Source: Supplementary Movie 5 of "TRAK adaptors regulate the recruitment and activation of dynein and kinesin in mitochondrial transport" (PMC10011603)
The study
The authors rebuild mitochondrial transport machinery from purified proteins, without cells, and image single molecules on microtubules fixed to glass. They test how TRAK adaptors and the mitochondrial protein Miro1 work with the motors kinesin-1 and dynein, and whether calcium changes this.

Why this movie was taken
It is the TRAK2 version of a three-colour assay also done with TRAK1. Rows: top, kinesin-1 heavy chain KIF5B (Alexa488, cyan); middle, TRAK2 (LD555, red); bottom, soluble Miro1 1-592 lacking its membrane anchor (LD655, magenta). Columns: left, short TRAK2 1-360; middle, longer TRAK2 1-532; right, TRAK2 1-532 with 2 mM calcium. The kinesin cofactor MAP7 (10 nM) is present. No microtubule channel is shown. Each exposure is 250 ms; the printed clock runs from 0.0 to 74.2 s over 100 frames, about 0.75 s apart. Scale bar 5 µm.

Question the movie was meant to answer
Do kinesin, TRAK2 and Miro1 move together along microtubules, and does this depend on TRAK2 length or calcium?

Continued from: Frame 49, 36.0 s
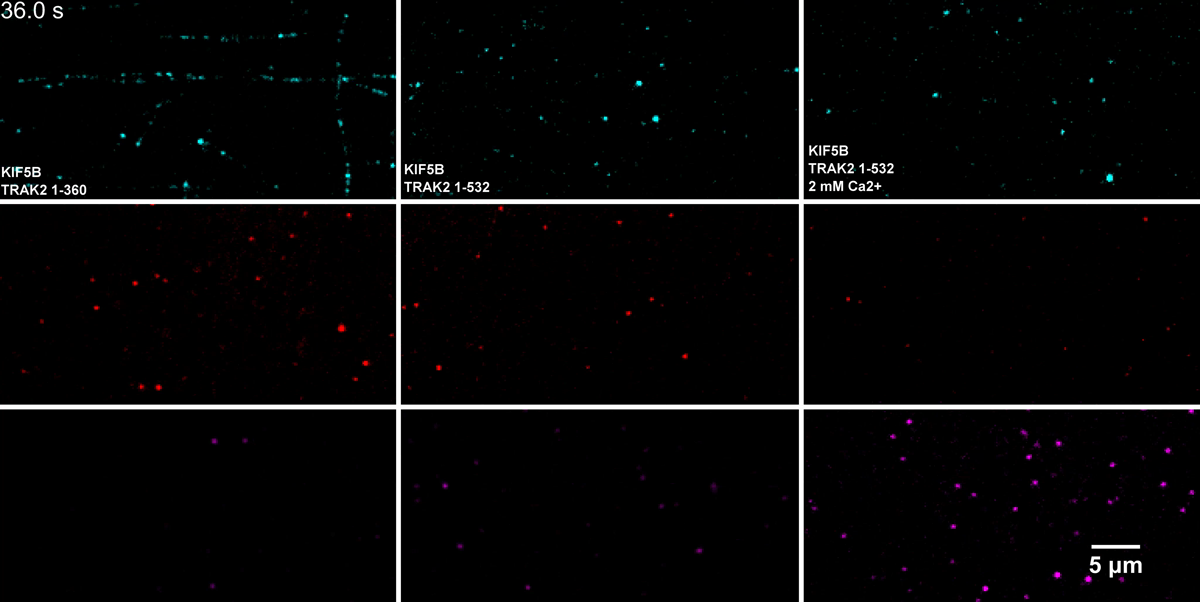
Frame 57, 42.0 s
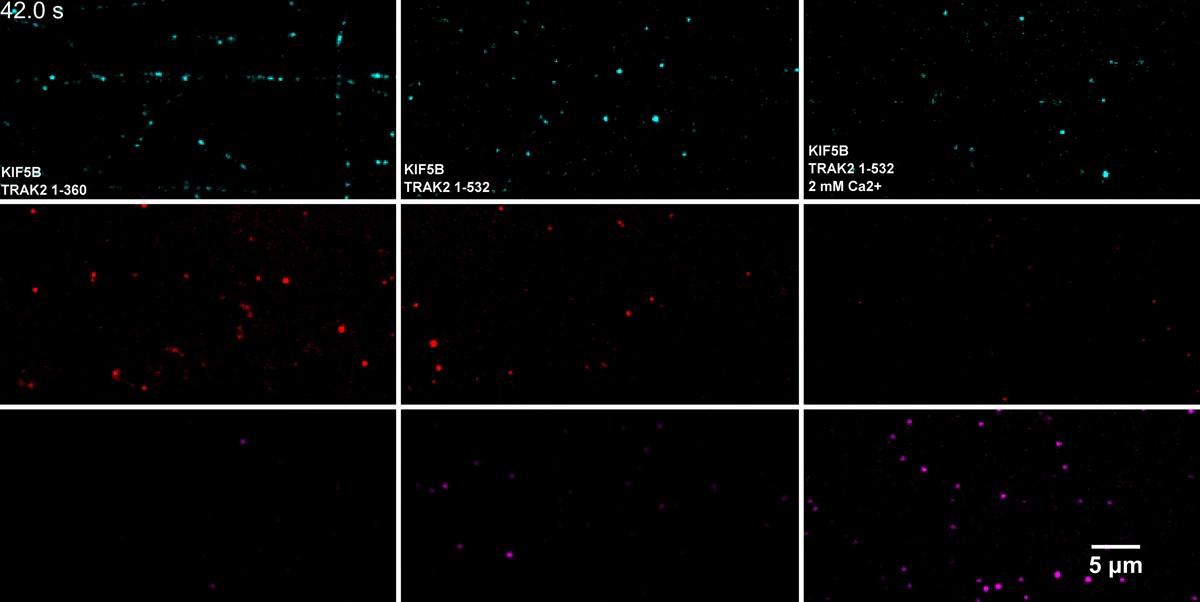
TRAK2 1-360 extends an unusually long run. The particle on the KIF5B-rich microtubule advances at every exposure I can follow, covering nearly 4 µm in about 5 s at 0.7-0.8 µm/s, then reaches another TRAK2 spot. It appears to be the same traveller seen since about 19 s, so it has gone almost 14 µm without turning back, which fits kinesin stepping and not diffusion. KIF5B is somewhat stronger beneath it on this stretch than at other times, but crowding prevents naming its motor; no Miro1 joins it. The large TRAK2 that landed by the crossing microtubule never moves, while the KIF5B beside it fades or leaves, so coupling now looks unlikely. Another large TRAK2 appears to jump about 7 µm in 0.75 s, far too fast for kinesin; diffusion or a new arrival is more likely.

With TRAK2 1-532, the slow KIF5B covers another 2.4 µm at 0.4 µm/s without a visible partner. A bright Miro1 is bound from 37.5 s and barely moves, with neither TRAK2 nor KIF5B on it.

With calcium, the bright KIF5B walker stops at about 36.8 s and then holds its place, perhaps at a microtubule end or obstacle. TRAK2 remains scarce and Miro1 keeps exchanging; no three-protein run is evident.

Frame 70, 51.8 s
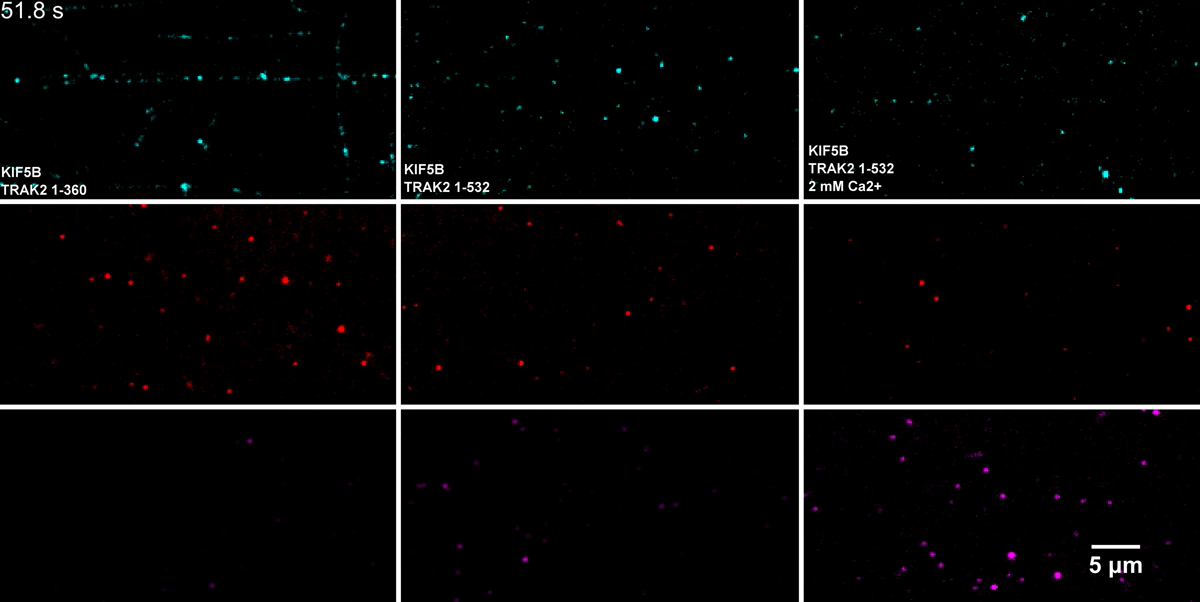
The long-travelling TRAK2 1-360 switches microtubules. At the crossing it leaves the KIF5B-rich line, turns onto a side microtubule, pauses for about 2-3 s from 45.8 s, then moves on, so whatever motor holds it probably grips two tracks in turn. Other TRAK2 follow along the KIF5B-rich line, one covering about 3.5 µm near 0.7 µm/s. None carries Miro1.

KIF5B probably keeps walking past TRAK2 without picking it up. On the crossing microtubule, a KIF5B spot advances about 4.5 µm from 46.5 to 51.8 s, near 0.9 µm/s, past the large immobile TRAK2, so proximity alone does not couple them. On another short track a TRAK2 and a KIF5B even move about 2 µm in opposite directions. The persistent Miro1 shifts about 0.7 µm while nearby TRAK2 holds still, which argues against a fixed complex.

With TRAK2 1-532, the lone KIF5B walker halts at about 42.8 s after some 18 µm and stays bound, perhaps at a microtubule end or obstacle. The bright Miro1 backs up almost 1 µm, then moves over 2 µm the other way, staying on one straight line; without a partner this fits diffusion along a microtubule.

With calcium, several TRAK2 spots newly appear, but none clearly joins Miro1 and KIF5B in a run.

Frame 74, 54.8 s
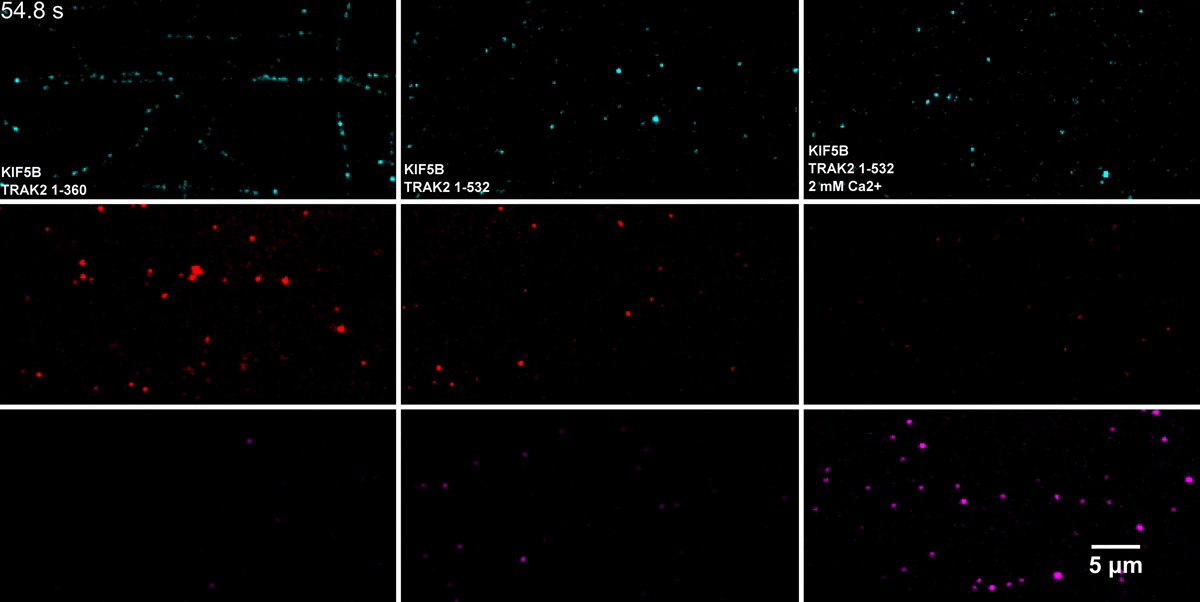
KIF5B is still walking the crossing microtubule in the TRAK2 1-360 field. Probably the same KIF5B spot as before covers another 2.6 µm at about 0.9 µm/s, moving farther from the immobile TRAK2. A smaller TRAK2 particle descends toward that site along the same line, about 2.5 µm at similar speed, continuing a movement begun by about 50 s. Shared heading and speed fit kinesin-driven transport, but no KIF5B coincides with it and it carries no Miro1. On the side microtubule the long-travelling TRAK2 moves on, and a second TRAK2 now turns off the KIF5B-rich line at the same crossing and follows it, so this junction repeatedly diverts adaptor.

The largest TRAK2 appears roughly 9 µm from another bright one that vanishes in the same 0.75 s, so this is diffusion or a new arrival. KIF5B also lights up more of a diagonal microtubule, showing continued motor recruitment.

With TRAK2 1-532, the Miro1 that wandered earlier now holds still, as do the brightest KIF5B spots.

With calcium, the brighter TRAK2 spots present at 51.8 s are gone by 54.8 s, so their binding was brief unless they bleached. Miro1 keeps exchanging without a three-protein run.

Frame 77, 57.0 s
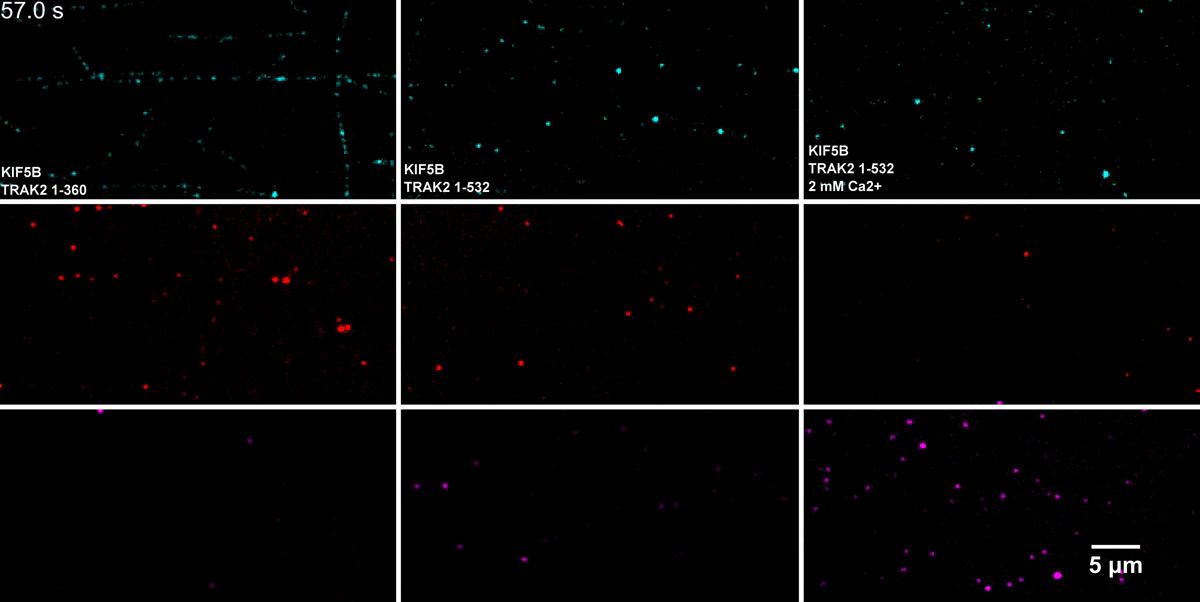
KIF5B and TRAK2 1-360 now share the side microtubule. The second TRAK2 to leave the KIF5B-rich line advances at every exposure along it, about 1.8 µm at 0.8 µm/s, behind the first, and by 57.0 s KIF5B decorates that same line. This strengthens the case for kinesin-driven adaptor transport, although no KIF5B spot can be matched to either particle. Two more TRAK2 particles run steadily in opposite directions along the KIF5B-rich line, at about 1.0 and 0.8 µm/s; since kinesin-1 walks one way, that line probably contains microtubules of opposite polarity. On the crossing microtubule the descending TRAK2 closes on the immobile one. None carries Miro1.

One new Miro1 spot does coincide with a newly arrived TRAK2 1-360 at the field edge, but with a single exposure and no clear motor, it could be an aggregate.

With TRAK2 1-532, a bright KIF5B lands and walks about 1.5 µm at 1 µm/s without TRAK2 or Miro1. With calcium, a KIF5B advances roughly 1 µm, also alone, while Miro1 keeps exchanging.

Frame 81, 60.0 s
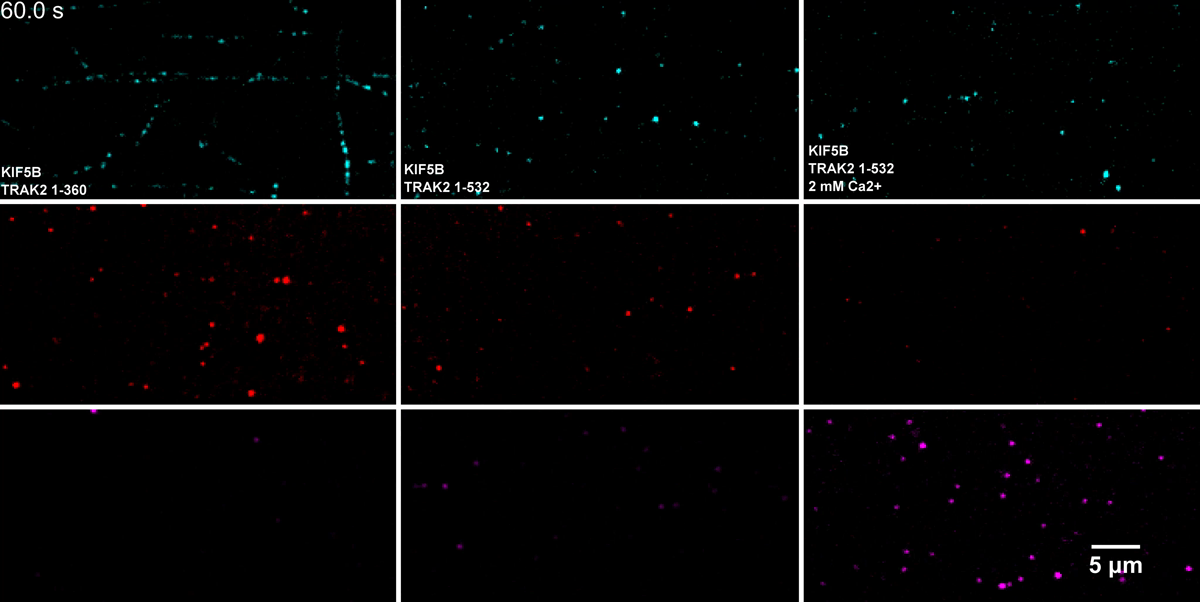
TRAK2 1-360 passes an obstacle: on the crossing microtubule the descending particle reaches the large immobile TRAK2 at about 57.8 s and emerges beyond it by 59.2 s, still moving the same way. The stuck particle therefore neither blocks nor captures it. Two other TRAK2 keep moving along the side microtubule off the KIF5B-rich line. Elsewhere, several TRAK2 spots line up by 58.5 s on a short track where KIF5B had walked, and most then hold position to 60.0 s, through pausing or direct landing. KIF5B also fills in the long diagonal microtubule, where almost no TRAK2 appears, so motor recruitment does not follow the adaptor.

The Miro1 at the field edge remains with TRAK2 1-360 for 3 s, and both shift about 0.6 µm together between 57.8 and 58.5 s, then stop. This makes chance overlap less likely, but one shared jump without a visible motor fits a tethered aggregate as well as a weak complex.

With TRAK2 1-532, a bright KIF5B walks steadily for 2.5 µm at 0.85 µm/s without visible partners. With calcium, another covers about 1.3 µm at 0.45 µm/s, again alone; nearby Miro1 stays put.

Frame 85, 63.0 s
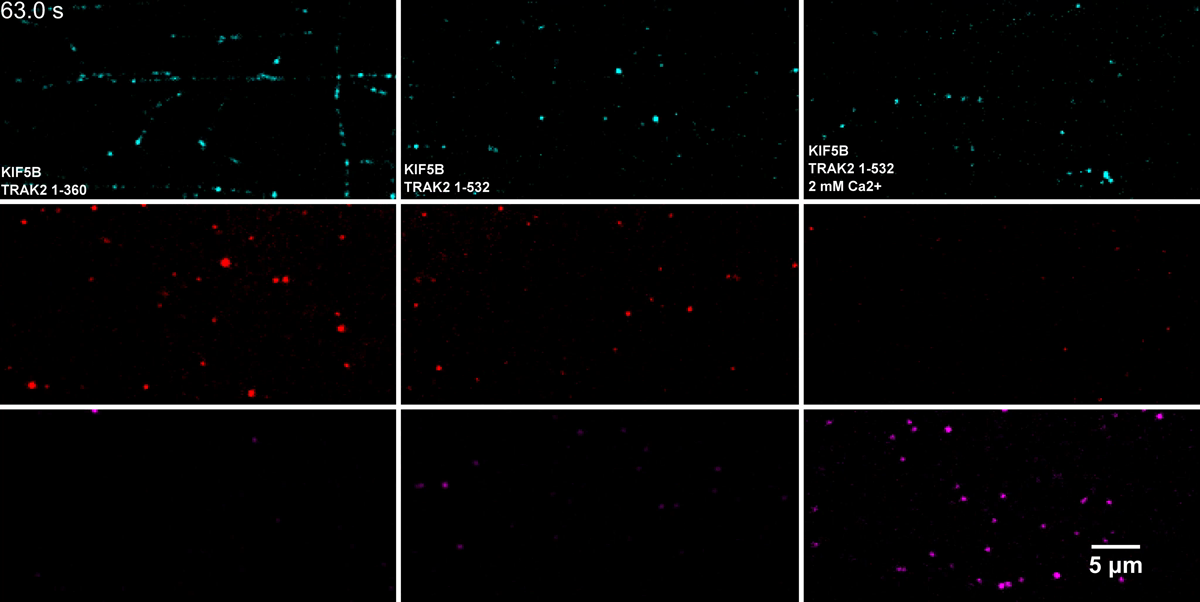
KIF5B appears to carry TRAK2 1-360 along the crossing microtubule. The TRAK2 particle that passed the immobile one advances at every exposure, about 1.9 µm in 3 s (0.6 µm/s), and from 60.0 s a KIF5B spot coincides with it and keeps pace. This supplies a motor not seen earlier in the run, although motors are crowded on this line. No Miro1 travels with them. On the side microtubule the long-travelling TRAK2 reaches the field edge at 61.5 s, having covered about 26 µm since about 19 s, mostly without a KIF5B signal on it.

On the short track, the row of TRAK2 spots thins to about two. One TRAK2 sits on a stationary KIF5B at 61.5 and 62.2 s, then disappears while KIF5B stays. That fits a paused complex losing its adaptor, though TRAK2 bleaching would look the same.

With TRAK2 1-532, the lone KIF5B walker hesitates for one exposure and then dims sharply at 62.2 s while walking on, so it probably lost label or one of several motors and did not detach; Miro1 there stays put. With calcium, KIF5B spots gather around the bright cluster and Miro1 keeps exchanging, but no three-protein run is evident.

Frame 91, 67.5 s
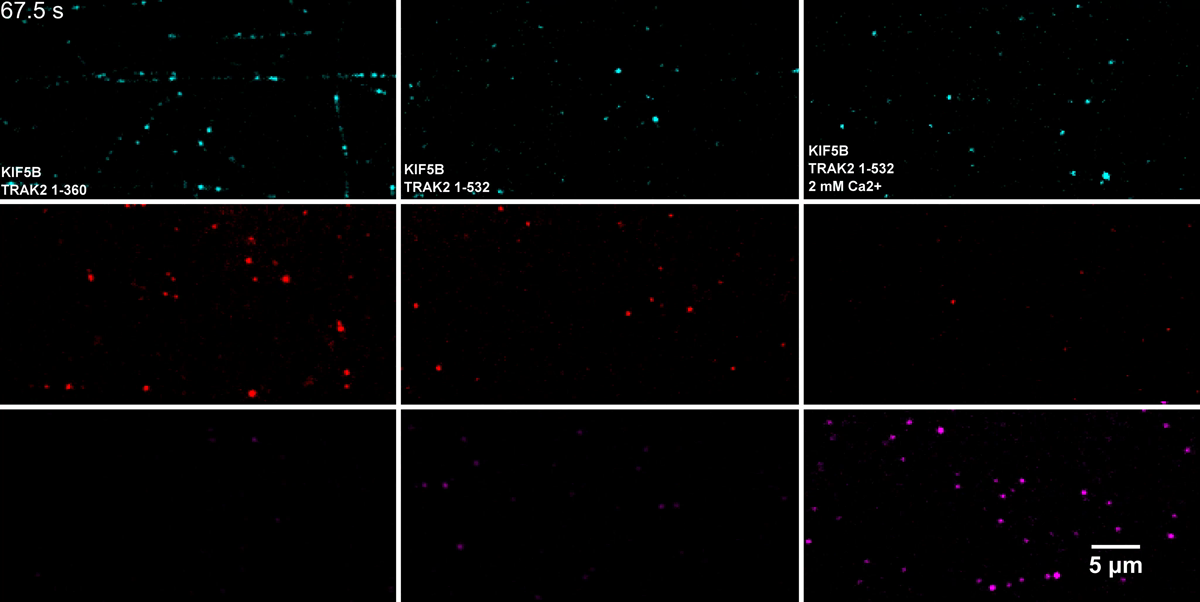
TRAK2 1-360 restarts on the KIF5B-rich microtubule. One of two neighbouring particles leaves its resting place after 65.2 s and advances about 2 µm at 0.9 µm/s, while the other stays. This start from rest fits a paused complex resuming stepping, though crowding hides its motor. Near the lower edge, another TRAK2 travels steadily for nearly 4 µm at about 0.9 µm/s; the printed label obscures KIF5B there. Neither carries Miro1. The TRAK2 followed with KIF5B on the crossing microtubule goes about 1.4 µm farther, rests from about 65 to 67 s, then creeps on, another pause rather than an end to the run. The second TRAK2 on the side microtubule reaches the field edge at 65.2 s.

At the field edge, TRAK2 1-360 and Miro1 vanish in the same 0.75 s interval. Joint loss, after their shared shift, suggests a physical link, but an aggregate leaving would look identical.

With TRAK2 1-532, the dimmed KIF5B keeps walking for over 3 µm at about 0.75 µm/s, while most Miro1 and the brightest KIF5B stay put. With calcium, a TRAK2 appears beside a KIF5B in the last exposure, without Miro1; one exposure cannot establish coupling.

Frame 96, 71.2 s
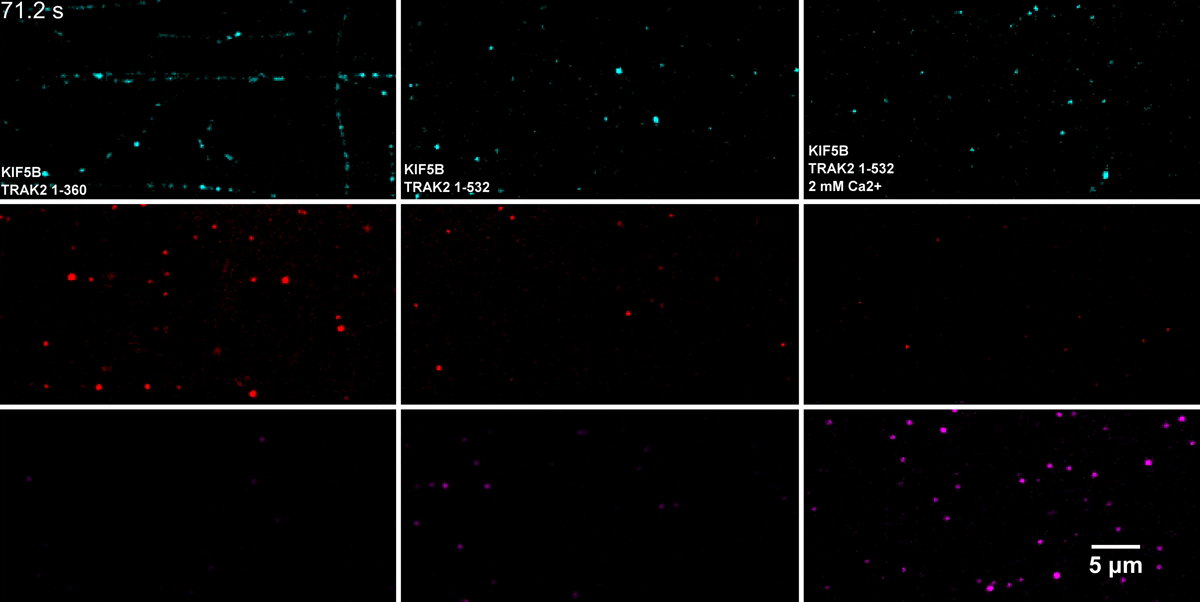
KIF5B ends a long solo walk in the TRAK2 1-532 field. The walker that had dimmed brightens again by 69.0 s, covers about 2.5 µm at roughly 1.1 µm/s without visible TRAK2 or Miro1, and merges with a fixed bright KIF5B at 71.2 s, after almost 14 µm in all. That fixed spot is where the earlier slow walker stopped, so two motors from different approaches halt at one place, probably a microtubule end or obstacle.

TRAK2 1-360 keeps travelling. Near the lower edge, probably the same particle as before advances another 3 µm at 0.8 µm/s. On the KIF5B-rich microtubule, one particle leaves another that stays behind and moves about 1.8 µm near 0.6 µm/s, brightening sharply at the end, probably because more TRAK2 arrives. Neither carries Miro1.

With calcium, the TRAK2 beside KIF5B lasts through 68.2 s without moving, then vanishes. Another TRAK2 coincides with a persistent Miro1 at 69.0 and 69.8 s, then vanishes while Miro1 remains. This allows brief TRAK2-Miro1 binding in calcium, but without a motor or movement it could be chance adhesion.

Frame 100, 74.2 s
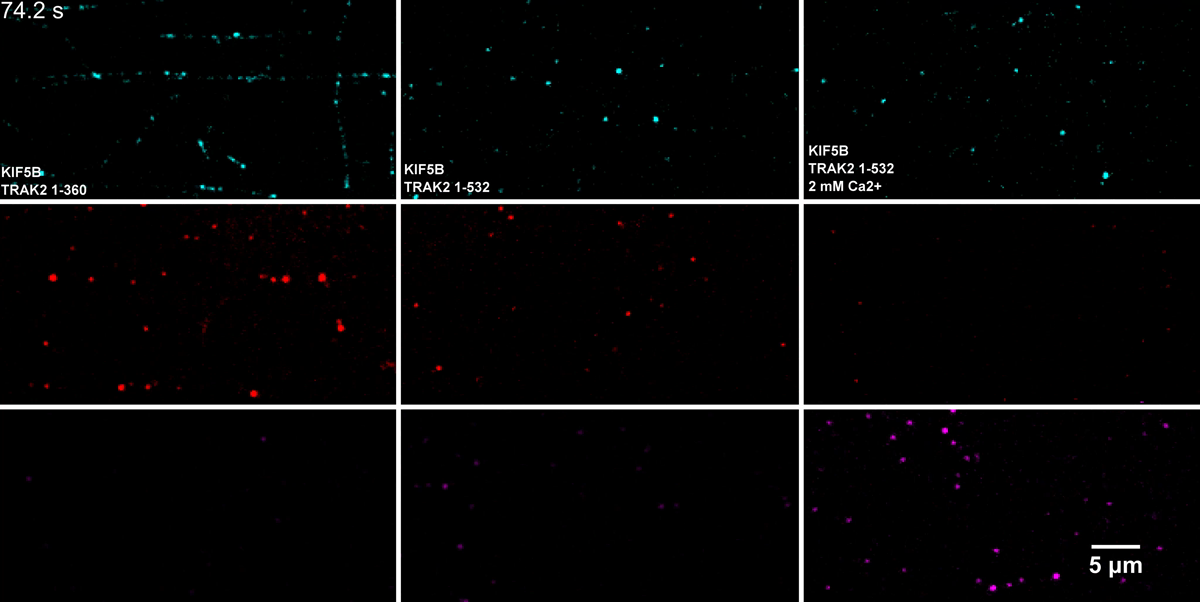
TRAK2 1-360 ends the movie still travelling, with large particles moving steadily in opposite directions on separate tracks. The one near the lower edge, probably the one followed earlier, covers another 2.4 µm at 0.8 µm/s; the particle that brightened at 71.2 s goes on for 2 µm along the KIF5B-rich line at 0.65 µm/s, so gaining TRAK2 did not stall it. Both fit kinesin stepping, though neither motor can be picked out and neither carries Miro1. KIF5B also lights up a short diagonal track and stays bright at one end without TRAK2, perhaps piling up at a microtubule end or obstacle.

With TRAK2 1-532, most visible Miro1 stays put. With calcium, many Miro1 spots leave, including a large one in the last interval, without a three-protein run.

Overall, KIF5B moves TRAK2 1-360, usually without Miro1, and walks in calcium. Shared TRAK2-Miro1 travel rests mainly on the early TRAK2 1-532 run, while one dim Miro1 crossed the TRAK2 1-360 field without visible partners; calcium's effect on the link remains unresolved.

